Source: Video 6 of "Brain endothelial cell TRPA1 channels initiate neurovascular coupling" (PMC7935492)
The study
The authors dissect small vessel preparations (a parenchymal arteriole with its attached capillaries) from adult mouse brain, mount and pressurise them in a chamber, puff drugs locally onto the far ends of the capillaries, and test which channels and receptors take part in signalling along the vessels.

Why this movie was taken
It is the drug-treated counterpart of a movie with ATP alone. The vessels come from Cdh5-GCaMP8 mice, in which only endothelial cells express the calcium sensor GCaMP8 (grey, brighter when calcium rises). The preparation is superfused with PPADS (10 µM), a pan-P2X receptor inhibitor, and ATP (10 µM) is puffed from a micropipette next to the distal capillaries after 10 s. Single panel, widefield epifluorescence, 20x objective; recorded at about 23 frames/s on average. The printed clock runs from 00:00 to 01:00, apparently min:s. Scale bar 50 µm. The caption heading says AITC, but its body and the text say ATP.

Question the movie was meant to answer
With PPADS present, does endothelial calcium change after the ATP puff, and if so, when and where?

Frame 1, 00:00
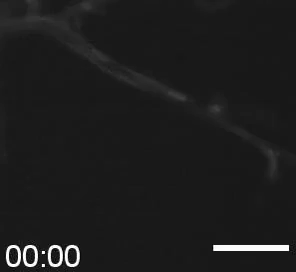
The endothelium is at rest, ten seconds before the ATP puff, with PPADS already in the bath. GCaMP8 is dim along the whole vessel, from the wider trunk with its side branches, probably the arteriole end, down to the thin, forked capillary, the likely target of the puff. One short stretch partway along and a small spot beside the vessel are somewhat brighter. These may be cells with higher resting calcium, but sensor level, thickness or a branch seen end-on could do the same, and one frame cannot tell them apart.

Endothelial cells line the vessel as a continuous, coupled sheet. In brain capillaries they can sense signals from nearby tissue and relay them upstream, where the contractile mural cells they control set blood flow. Extracellular ATP is one such signal: it opens P2X channels, letting in calcium and sodium, and can also act on P2Y receptors, which release calcium from stores through IP3. ATP released by one cell can excite the next, so a local rise may spread as a wave.

PPADS tests how much of this depends on P2X. A silent endothelium would point to P2X; a surviving rise would suggest P2Y or incomplete block. PPADS also inhibits some P2Y receptors, so silence alone would not be decisive.

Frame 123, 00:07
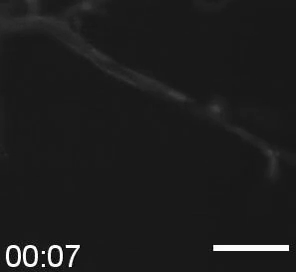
[clock 00:07] The endothelium stays at rest, with about three seconds to go before the ATP puff. GCaMP8 holds nearly the same dim level from the trunk to the forked capillary, and no cell shows a clear transient or passes a rise to its neighbours. With PPADS in the bath, these cells are therefore not visibly firing on their own, so a rise beginning at the capillary end after 10 s could be credited to the puff more safely.

The brighter stretch and the spot beside the vessel also persist in place. That makes a brief calcium event caught by chance in the first frame unlikely, and leaves a steady difference in sensor amount, thickness or resting calcium. The stretch looks slightly softer now, a change too small to read as falling calcium. This quiet baseline says nothing yet about PPADS, because the receptors have not been challenged with the puffed ATP.

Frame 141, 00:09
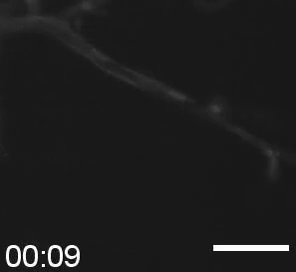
[clock 00:09] The endothelium is still at rest in the last second or so before the ATP puff. GCaMP8 shows no sustained rise in the trunk, its side branches or the forked capillary, and no signal travels from cell to cell. The brighter stretch and the spot beside the vessel keep their place and their approximate brightness, which again fits a steady difference between regions better than a calcium transient.

Underneath, pumps in the plasma membrane and the store membrane are probably balancing small calcium leaks, holding the cytosol near its resting level. Slow or very local signals could still be hidden, because this dim widefield signal would miss small ones. The value of this interval is as a baseline taken just before the challenge: a clear rise starting at the capillary fork after 10 s would stand out against it.

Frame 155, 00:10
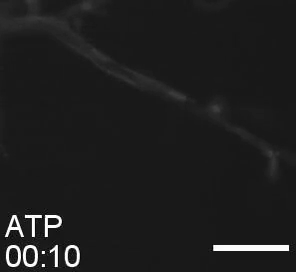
[clock 00:10] The endothelium is still at rest as the ATP puff begins, marked by the label that appears at 10 s. GCaMP8 stays at its baseline level in the forked capillary, the brighter stretch and the trunk, so no cell has visibly raised its calcium at this first moment.

This is too early to credit PPADS with any block. ATP must first leave the pipette and reach the capillary cells. P2X channels can then open within milliseconds, but enough calcium has to build up to brighten the sensor; the P2Y route is usually slower, because IP3 must be made before the stores release calcium. A response could therefore lag the label by a fraction of a second to several seconds. The test starts now: a direct response should begin in the distal capillary cells, and only a later rise in cells farther upstream would suggest relay along the vessel.

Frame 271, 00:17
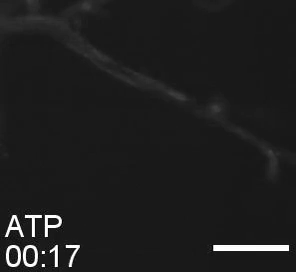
The endothelium mounts no vessel-wide response in the first seven seconds after the ATP puff began, although it is not completely silent. GCaMP8 stays near baseline at the fork and in the trunk, where the ATP-alone recording of what looks like the same vessel shows rises of two- to fivefold, starting beside the bright spot and in the fork's short branch within about 1.5 seconds and reaching the trunk by about 00:15. The preparation can therefore respond strongly to this kind of puff, and PPADS probably removes most of that by keeping P2X channels shut.

Two small local signals remain. A few micrometres of wall between the trunk and the brighter stretch rise by about 30% just after 00:10 and fade over some four seconds, without recruiting a neighbour. The capillary wall next to the spot climbs slowly by less than a fifth. That is where the untreated response starts, so this may be a weak leftover ATP response, or chance local calcium activity.

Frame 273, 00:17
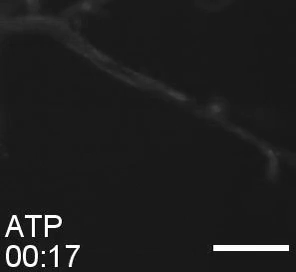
[clock 00:17] The endothelium did not visibly change: the clock still reads 00:17, and GCaMP8 stays at baseline in the forked capillary, the brighter stretch and the trunk. Less than a second has passed, so this adds almost nothing to the case for a PPADS block. It shows only that no fast rise began in the distal capillary cells within this brief interval, and that none was travelling upstream. A slow release from stores through P2Y receptors could still follow.

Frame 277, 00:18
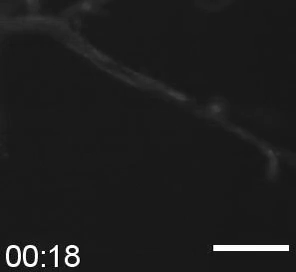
The endothelium as a whole remains near rest as the ATP label disappears, which probably marks the end of a puff of about eight seconds. GCaMP8 has not risen in the forked capillary, the brighter stretch or the trunk, and no wave has set out upstream during the labelled exposure, whereas without PPADS nearly the whole vessel is bright by this point. Only the capillary wall beside the bright spot stays slightly raised.

If the label tracks delivery, ATP around the distal capillary should now fall as it diffuses away, washes out in the bath flow and is broken down by enzymes on cell surfaces. P2X channels need bound ATP to open, and many desensitise during exposure, so a first P2X response becomes less likely from here. Store release through P2Y receptors could still appear late, because IP3 signalling can outlast the ATP. The lack of a spreading response fits a PPADS block, though a failed puff in this one recording cannot be excluded.

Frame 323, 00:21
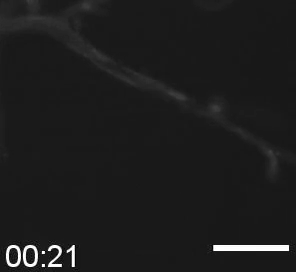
The endothelium still shows no spreading response about three seconds after the ATP label disappeared, but two small patches of cells signal locally. The capillary wall beside the bright spot, raised slightly since soon after the puff began, peaks about 45% above its resting level near 00:18 to 00:19 and then declines. A patch of the trunk wall near a side branch, about 120 µm away, rises by about 30% and is back near baseline within three seconds. The vessel between them does not brighten in sequence, so these look like separate local calcium events and not a relay.

The fork itself stays at baseline. In the untreated recording, calcium spreads from the spot region to the trunk at roughly 30 µm per second, so a relayed response would have crossed this vessel by now. Probably too little calcium enters through PPADS-blocked P2X channels to start it. A store release strong enough to spread through P2Y receptors also looks less likely with each second.

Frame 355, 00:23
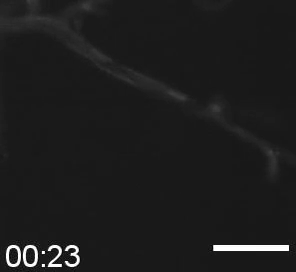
[clock 00:23] The endothelium did not visibly change over these two seconds. About thirteen seconds after the ATP label came on, GCaMP8 remains at baseline in the forked capillary, and no rise has started there or moved toward the brighter stretch and the trunk. The vessel walls differ in sharpness between the two frames by no more than their usual flicker.

The continued quiet slightly strengthens the case against a delayed, large store release through P2Y receptors, but it cannot separate a PPADS block from ATP that never reached the cells. The trunk also keeps about the same width, so the vessel shows no obvious dilation or constriction. The mural cells that would drive such a change are unlabelled, however, and a small change in diameter could be missed here.

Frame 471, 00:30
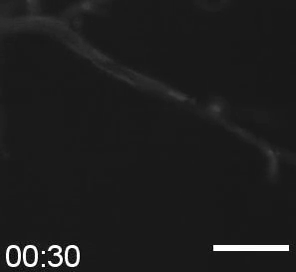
A small patch of endothelium switches on locally while the rest of the vessel stays at rest. From about 00:28 a short, dim stretch of wall just downstream of the brighter stretch raises GCaMP8 by about 80% over roughly two seconds, so that the brighter stretch seems to gain a tip. The rise stays within several micrometres and recruits neither the brighter stretch nor the capillary toward the fork, which remains at baseline. The position of the vessel does not shift and the local signal increases overall, so a calcium event is likelier than a change of focus.

It comes some 18 seconds after the ATP label came on, long after the untreated vessel's response peaked and when that response has almost decayed, so it is probably spontaneous local activity, for example release through IP3 receptors, and not a delayed answer to the puff. Cells here can still raise calcium in PPADS, yet this does not turn into a relay.

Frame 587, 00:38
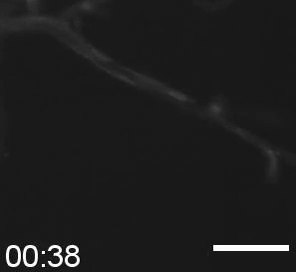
The endothelium continues to signal only in isolated patches. The wall just downstream of the brighter stretch returns to rest by about 00:32, and near 00:34 the capillary wall beside the bright spot rises by about 30% for roughly two seconds before fading. The fork and the trunk stay at baseline, and neither event moves along the vessel.

Twenty-eight seconds after the ATP label came on, any ATP response like that of the untreated vessel would be over. What remains are brief, local calcium rises at changing places, so these cells and the sensor are working. Probably the missing piece is the spread from cell to cell: in other work on these preparations, blocking P2X receptors stops calcium signals from propagating through the capillary bed (PMC8151290). The small rises could come from stores or from channels that PPADS does not block; nothing here tells which.

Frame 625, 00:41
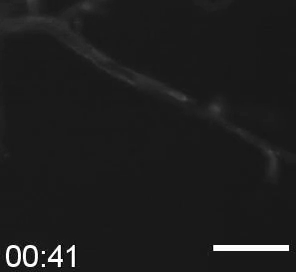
A small patch of endothelium at the downstream tip of the brighter stretch fires a local calcium event. GCaMP8 there climbs by about 40% within half a second at about 00:39 and holds for more than a second as a bright point a few micrometres across. The vessel does not shift and the summed local signal increases, so a focus change is unlikely. This is a neighbouring site, about 7 µm from the patch that was active at 00:30.

At nearly the same time the wall about 30 µm farther upstream, which had brightened just after the puff label appeared, rises again by about a fifth, and a patch nearer the trunk is up by about a quarter. The overlap could mean shared activity or coincidence; the fork did not brighten first, so it does not look like an ATP response relayed from the distal end. The rest of the vessel stays at rest, which fits cells that can raise calcium locally while PPADS keeps the P2X-dependent spread from starting.

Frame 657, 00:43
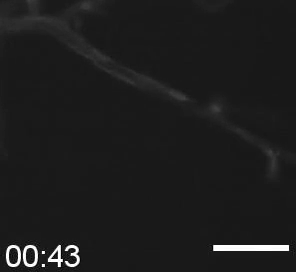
The local calcium event at the tip of the brighter stretch is being cleared. GCaMP8 there falls from its plateau over about two seconds and is roughly three-quarters of the way back, while the upstream wall patch that rose with it also returns to baseline. A fast rise, a plateau of a second or more and a slower decline are what a local calcium release followed by pumping would produce.

The trunk walls soften abruptly at about the same moment, but that is a compression refresh of the whole picture; the tip had already been dimming for more than a second, so the fade is not explained by it. The fork's short branch neither dims nor visibly constricts. No neighbour has been recruited and nothing has travelled upstream, so the event stays local, as expected if cell-to-cell spread depends on P2X channels that PPADS keeps shut.

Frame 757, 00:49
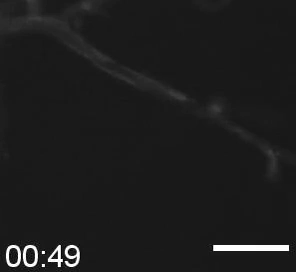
Endothelial cells in a side branch, where it joins the trunk, produce the largest calcium event so far. From about 00:44 GCaMP8 there rises by roughly 50%, dips, then rises again to about 70% above its previous level near 00:47 and falls over the next few seconds. The active patch covers about 120 µm², perhaps part or most of one cell. Two peaks about two seconds apart are what repeated release from IP3-sensitive stores could give, although repeated channel opening is not excluded.

The event begins 34 seconds after the ATP label came on and at the opposite end of the vessel from the fork, which stays at baseline, so it is probably not a response carried up from the puff. The trunk beneath does not brighten as a whole and no wave runs down the vessel. The cells are clearly capable of a calcium rise in PPADS, but the rise does not spread.

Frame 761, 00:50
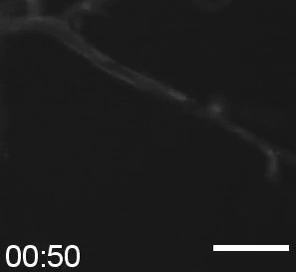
[clock 00:50] The endothelium did not visibly change as the clock passed from 00:49 to 00:50, forty seconds after the ATP label came on. GCaMP8 stays at baseline in the forked capillary, the brighter stretch and the trunk, and the fork and vessel walls vary only within their usual flicker.

Only a small fraction of a second has passed. That is long enough for P2X channels to open, but too short for a store release or a cell-to-cell wave to develop, so this moment adds almost nothing to the case for a PPADS block. It shows only that no abrupt, large calcium rise began in any of these cells. The distal cells probably remain below the threshold for a response, with the same doubts about ATP delivery and the P2Y receptors that PPADS may also inhibit.

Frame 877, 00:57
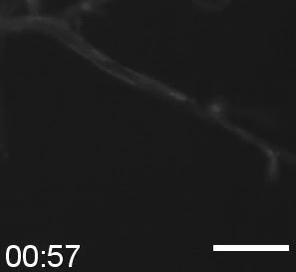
Two neighbouring patches of endothelium signal again, about halfway along the vessel. The wall just downstream of the brighter stretch begins to rise near 00:52 and reaches about 80% above rest, and at about 00:55 the capillary wall beside the bright spot, roughly 20 µm farther toward the fork, jumps by about 65% for a second or so and fades. Both places were active earlier, at about 00:30 and 00:34, so they behave as recurring calcium sites. Their overlap may mean that one cell influenced the next, or may be coincidence; nothing passes on to the fork or the trunk.

These events come more than 40 seconds after the ATP label came on, so they are probably spontaneous. They show that the cells remain able to raise and clear calcium, and that no general calcium overload has developed. The vessel-wide response seen without PPADS is still absent, and blocked P2X channels remain the probable cause.

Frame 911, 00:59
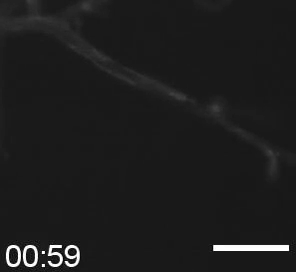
The endothelium settles over these last two seconds. The capillary wall beside the bright spot has dropped most of the way back, the wall just downstream of the brighter stretch stays moderately raised, and GCaMP8 at the fork remains at baseline, about 49 seconds after the ATP label came on.

With PPADS present, no large or spreading endothelial calcium rise has followed the puff, while small, brief and isolated rises have appeared along the vessel. Blocked P2X channels probably prevented the main response. A PPADS effect on P2Y receptors, or a missed puff in this recording, could look similar, but a puff of the same kind excites what looks like the same vessel without the drug.

Quiet calcium also does not mean that no signal passed. In other work, adenosine, which forms as ATP is broken down, can open potassium channels in brain capillary cells. The resulting voltage change could travel along the endothelium unseen by GCaMP8.

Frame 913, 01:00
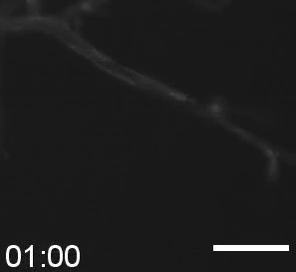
The endothelium did not visibly change as the clock passed to 01:00, about fifty seconds after the ATP label came on. GCaMP8 is at its low level in the forked capillary, and no wave is on its way upstream; only the wall just downstream of the brighter stretch is still above its resting level after its recent event.

This last moment adds little to the conclusion: with PPADS present, no vessel-wide calcium response to ATP is seen. The distal cells probably never took in enough calcium through P2X channels to start one. Which subunits carry it is open. PPADS blocks most P2X types at a few micromolar, but human P2X4 needs about 30 µM and rat P2X4 is insensitive (PMC6102130), so a nearly complete loss at 10 µM would point away from channels made of P2X4 alone, if the mouse channel behaves alike. Loss of single subunits in the endothelium would test that.

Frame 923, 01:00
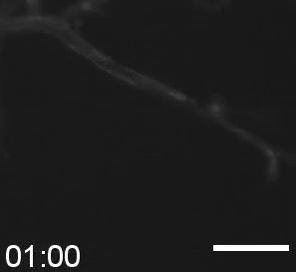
The endothelium did not visibly change while the clock still read 01:00. GCaMP8 stays at its low level in the forked capillary, and the vessel keeps its shape.

A fraction of a second is too short to test slow store release or relay, so this moment adds only that no abrupt calcium rise began. The brighter stretch and the spot beside the vessel still stand out about as they did before the puff, although their surroundings have flickered. That persistence makes a passing calcium event an unlikely cause of their steady brightness, and leaves a difference in sensor level, thickness or resting calcium.

The answer is unchanged: with PPADS present, no spreading rise follows ATP, and only small local rises occur. Blocked P2X channels probably explain the missing response, but PPADS acting on P2Y receptors, or ATP that failed to arrive in this recording, remains possible.

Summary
Brain capillary endothelial cells can sense extracellular ATP through P2X channels, which admit calcium, and P2Y receptors, which can release it from stores. A calcium rise passed from cell to cell could carry the signal upstream toward the arteriole, where contractile mural cells set blood flow. Here PPADS was present throughout to inhibit P2X. From 00:00 to 00:10 the endothelium rested, with dim, steady GCaMP8. The ATP label was on from about 00:10 to 00:18, yet no vessel-wide rise or wave followed up to 01:00. In the ATP-alone recording of what looks like the same vessel, calcium rises two- to fivefold within a few seconds, crosses to the trunk at roughly 30 µm per second and is nearly gone by 00:30. PPADS therefore probably removes the main response by blocking calcium entry through P2X channels. Small local calcium rises persist: in the wall upstream of the brighter stretch near 00:11, beside the spot near 00:19, 00:34 and 00:55, around the downstream end of the brighter stretch near 00:30, 00:40 and 00:55, and most strongly in a side branch near 00:44 to 00:50. None spreads.

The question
With PPADS present, no large or spreading endothelial calcium change follows the puff. Averaged over the vessel, the signal stays within a few per cent of baseline, against a rise of well over 100% without the drug. The fork stays quiet throughout. The remaining changes are isolated rises of about 20 to 80% in patches of several micrometres, lasting a few seconds and mostly unrelated in time to the puff. The slow rise beside the spot from 00:11 to 00:19, where the untreated response begins, could be a weak leftover ATP response. The cause is well supported but not settled. The same vessel can respond to this kind of puff, and in another preparation of the study removing extracellular calcium abolishes the response, which fits calcium entry as its main source. PPADS also inhibits some P2Y receptors, however, and this movie alone cannot prove that ATP arrived.

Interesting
1. Local calcium events continue in PPADS, some recurring at the same site, but do not recruit the vessel. IP3-dependent release, or channels insensitive to PPADS, could cause them. They are probably spontaneous, because the ATP-alone recording shows small local rises before its puff too. Confidence is high for the side branch and the tip of the brighter stretch, lower for the weakest. Confocal recordings with an IP3-receptor blocker or without extracellular calcium would test the source.

2. The block at 10 µM PPADS says something about the P2X type. Human P2X4 needs about 30 µM and rat P2X4 is insensitive (PMC6102130), so channels made only of P2X4 are unlikely carriers if the mouse channel is similar. Confidence is moderate. Subunit-selective blockers or endothelial gene deletion would test it.

3. One stretch and a spot beside the vessel stay brighter throughout. They are also among the strongest responders to ATP without PPADS, so they may hold more sensor or more responsive cells, or be seen end-on. The persistence is certain; the cause is not. A calcium-insensitive reference dye and a z-stack would separate these.

4. The vessel shows no obvious diameter change after ATP. Confidence is low, because the walls are blurred and mural cells unlabelled. Labelled mural cells and a voltage recording would show whether a calcium-silent electrical signal passed.

